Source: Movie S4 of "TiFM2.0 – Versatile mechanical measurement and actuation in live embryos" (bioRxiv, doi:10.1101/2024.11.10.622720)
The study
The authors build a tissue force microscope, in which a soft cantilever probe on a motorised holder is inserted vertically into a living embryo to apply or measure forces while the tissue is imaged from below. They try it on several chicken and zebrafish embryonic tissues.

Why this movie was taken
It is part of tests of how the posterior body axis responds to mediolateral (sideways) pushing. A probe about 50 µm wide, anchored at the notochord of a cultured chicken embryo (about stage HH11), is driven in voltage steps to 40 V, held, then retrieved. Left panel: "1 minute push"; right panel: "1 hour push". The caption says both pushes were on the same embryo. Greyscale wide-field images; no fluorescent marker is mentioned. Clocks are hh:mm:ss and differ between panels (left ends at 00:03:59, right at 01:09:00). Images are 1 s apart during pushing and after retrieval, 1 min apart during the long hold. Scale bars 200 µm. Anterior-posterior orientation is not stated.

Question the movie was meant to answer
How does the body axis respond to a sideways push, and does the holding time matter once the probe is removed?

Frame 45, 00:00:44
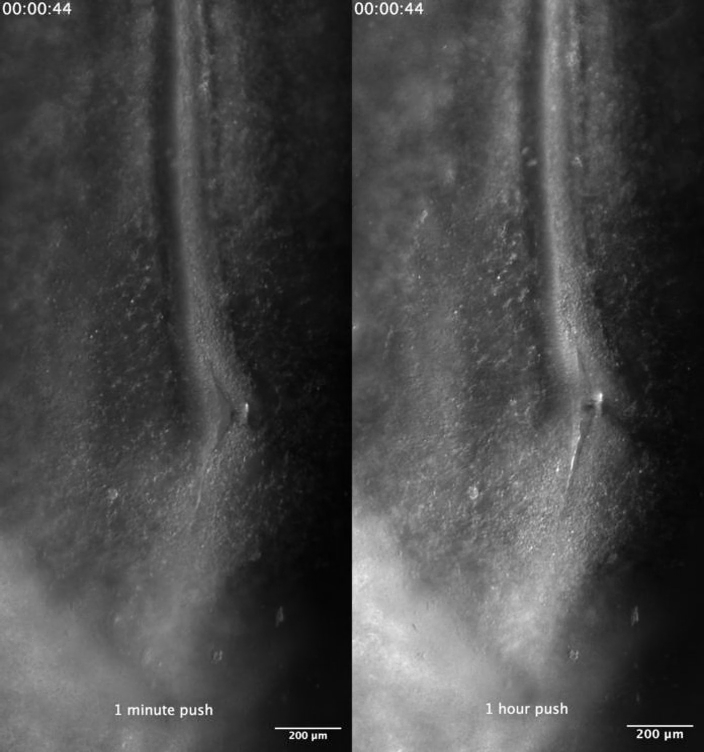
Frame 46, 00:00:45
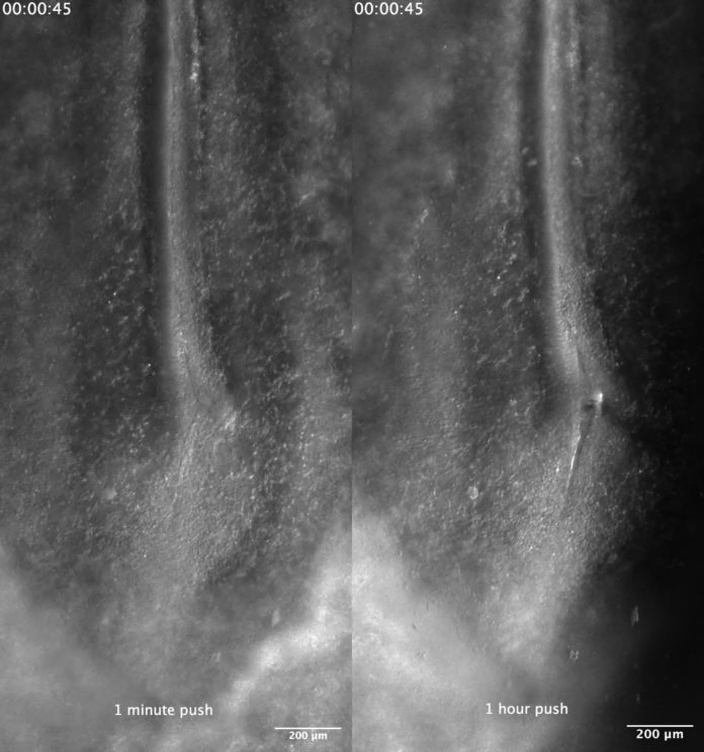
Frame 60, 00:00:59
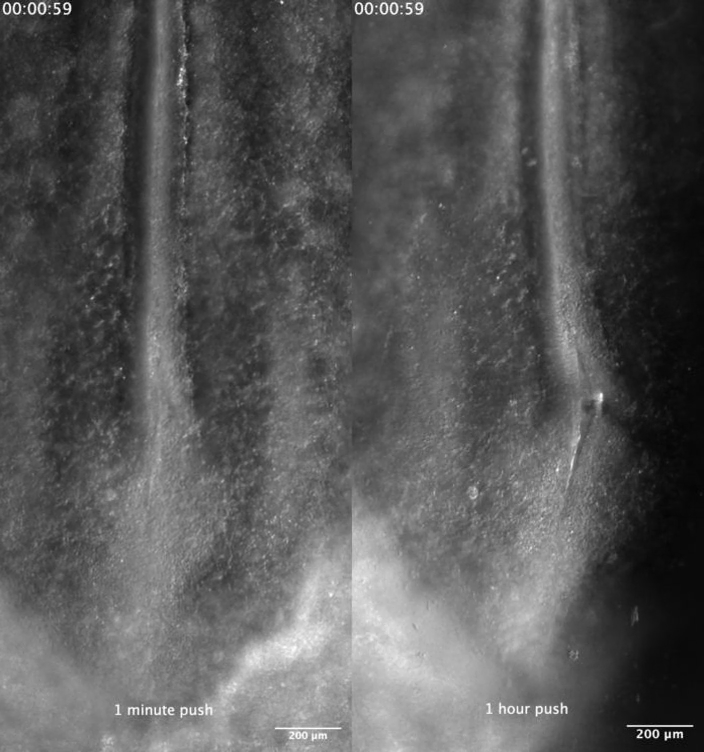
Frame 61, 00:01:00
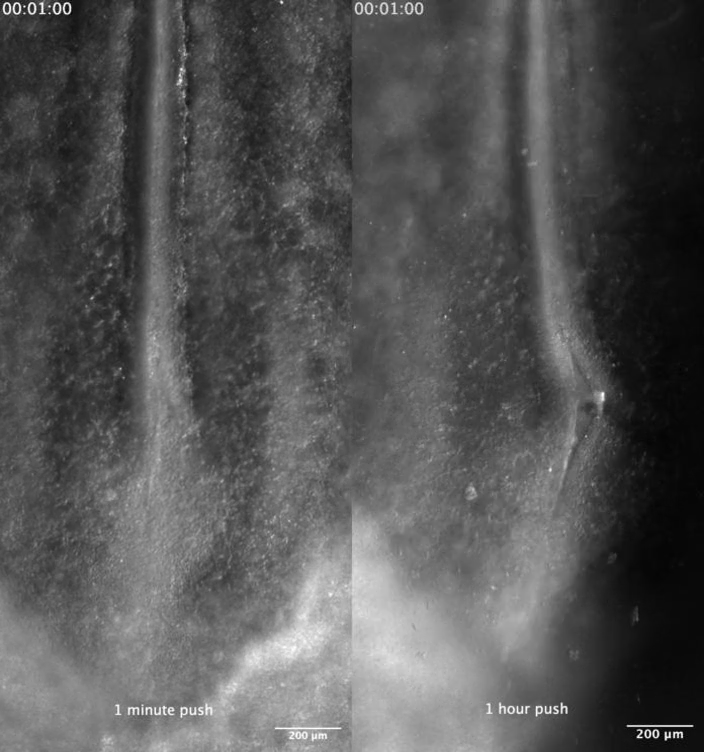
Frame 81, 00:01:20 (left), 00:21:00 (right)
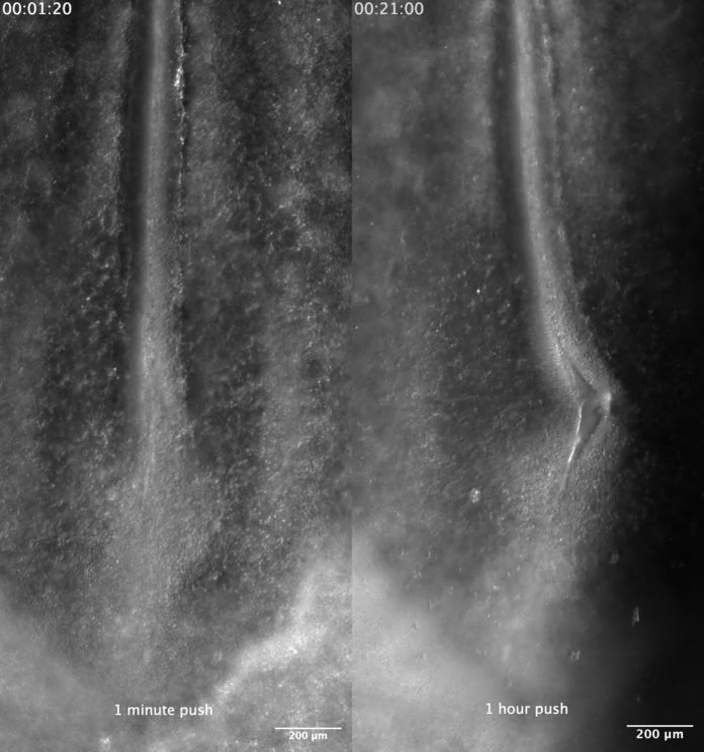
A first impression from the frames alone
An hour of holding leaves a sharper residual bend without reducing the elastic spring-back. The frames show the axis nearly straight within about 15 s of the short push, but still visibly kinked about 3 min 40 s after the long one. The spring-back after the hour is nevertheless at least as large (about 245 µm against about 200 µm in all, from the notes). A simple Maxwell-like tissue held at fixed displacement for an hour should have lost its recoil. The tissue therefore seems to keep a long-lived elastic network while gaining extra local bend during the hold. That suggests two compartments, such as a persistent elastic cord or matrix and a yielding zone at the cord-to-posterior-mass junction. Damage from the earlier push and the larger split are serious alternatives.

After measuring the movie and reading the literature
Hour-long push leaves only a local kink
In one chick embryo, the body axis as a whole sprang back about as far after an hour of sideways pushing as after a push of under a minute, but more slowly, while a short step in the cord beside the torn probe site stayed.

This rests on one embryo, pushed briefly and then for an hour. The tests that would settle cause (fresh embryos, repeated short pushes, force during the hold) cannot be run on the film.

The kink is real. After the short push the cord's edge returned to its original line. After the long push it kept a sideways step of about 45-60 µm just at the probe site, flat from 60 s after release to the end, beside an open split. So the step appears in one of one long push and none of one short push.

The claim of undiminished spring-back is half right. Over the whole axis recoil was similar, 219 and 197 µm by cord ridge or 208 and 216 µm by patch tracking; the reader's 245 against 200 µm was not reproduced. The bend between anterior and posterior arms fell from 12.7 and 14.3 degrees to 3.1 in both cases. At the junction itself, however, recoil was reduced: relative to the anterior axis, patches at the probe level recovered 59 and 56 µm after the short push but 17 and -8 µm after the long one. A patch slightly further forward shows no such loss, and the flank differs little, so the effect is narrow.

Two further points limit the reading. Recovery after the hour is slower, with a slow time of about 60 s against 33 s, and is unfinished at the end. And the embryo moved during the hold: at frame 82 the tissue jumped about 50 µm and the bend fell from 13.7 to 10.1 degrees with a focus change, while dust stayed put. The anterior tissue ended about 120 µm from its start, so absolute residuals are unreliable.

A lasting elastic part is therefore seen; that it is the cord is not, because flanks recoil too. A yielding zone at the junction fits, but so does a wound enlarged by the second push. I cannot separate them.

The source paper already plots both relaxations, with residuals of 0 and 62 µm and similar recovered distances, and calls the difference plastic; Fig S1 does not show this experiment. The nearest other paper reports elastic anterior and plastic posterior tissue under lengthwise load. What remains is a spatial detail in one embryo: the 'permanent axis curvature' is a local step beside a tear.

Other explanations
(a) Cumulative damage: second push on the same embryo, slit already visible at right frame 1 and open during the hold. It predicts a local step with normal arms, as seen. About 45% as main cause of the step; no test in the movie separates it from (b).
(b) Hold-time-dependent remodelling at the cord/posterior-mass junction: compatible, untested, about 30%.
(c) Incomplete recovery: real for the wide bend and lab-frame residual (6 µm/min at end; a 70 s fit overstates the plateau by about 18 µm). Rejected for the step, which is flat from 60 s to 222 s.
(d) Embryo shift, rotation, growth or drying in the hold: shown for lab-frame values; cause unknown. It could also alter load on the junction, so it is not excluded as a contributor.
(e) Camera drift: rejected, dust stays within about 6 px.
(f) Maxwell fluid with full relaxation: excluded by the recoil, but the paper does not propose it.

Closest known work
Nearest outside the source, opened: PMC11466625. HH10-12 chick axis pulled 1-2 min or compressed ~5 min recoils elastically but keeps ~100-200 µm posteriorly; it concludes the AP axis grades from stiffer and elastic to softer and plastic. Same: elastic/yielding division, hold and release. Differs: lengthwise load, no comparison of hold times. What is left as new: sideways load, and where the residual sits, in 1 embryo.
Source preprint, opened: same embryo, residual and recoil curves; lacks the spatial split.
PMC10259510, opened: sustained AP pulling, no tearing and wound disappears; no lateral recoil.
PMC7487363, opened: HH10 quail tissue as a Zener solid; recounts biphasic elastic then plastic response of compressed aggregates.
PMC8061695, opened: review; plasticity needs a stress magnitude or duration threshold.
PMC3011006, abstract only: Xenopus tissue, simple linear viscoelastic model.

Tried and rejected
Lab-frame residual rejected: the right flank at probe level ends 39 µm left of its start and anterior tissue about 120 µm. First kink size of about 80 µm replaced by about 45-60 µm after an independent edge detector. First rotation estimate (left residual 1.6 deg, few posterior points and dust included) redone with bootstrap (3.1 deg). Camera drift rejected from dust. 70 s fits rejected as plateau estimates. Positive controls: the tracker resolves the loading steps to 11-13 deg; the edge detector finds the loaded left step and its loss. Loaded frame 60 at right gave 35-115 µm across scales at y=400, so was not used. Searches found no closer work.

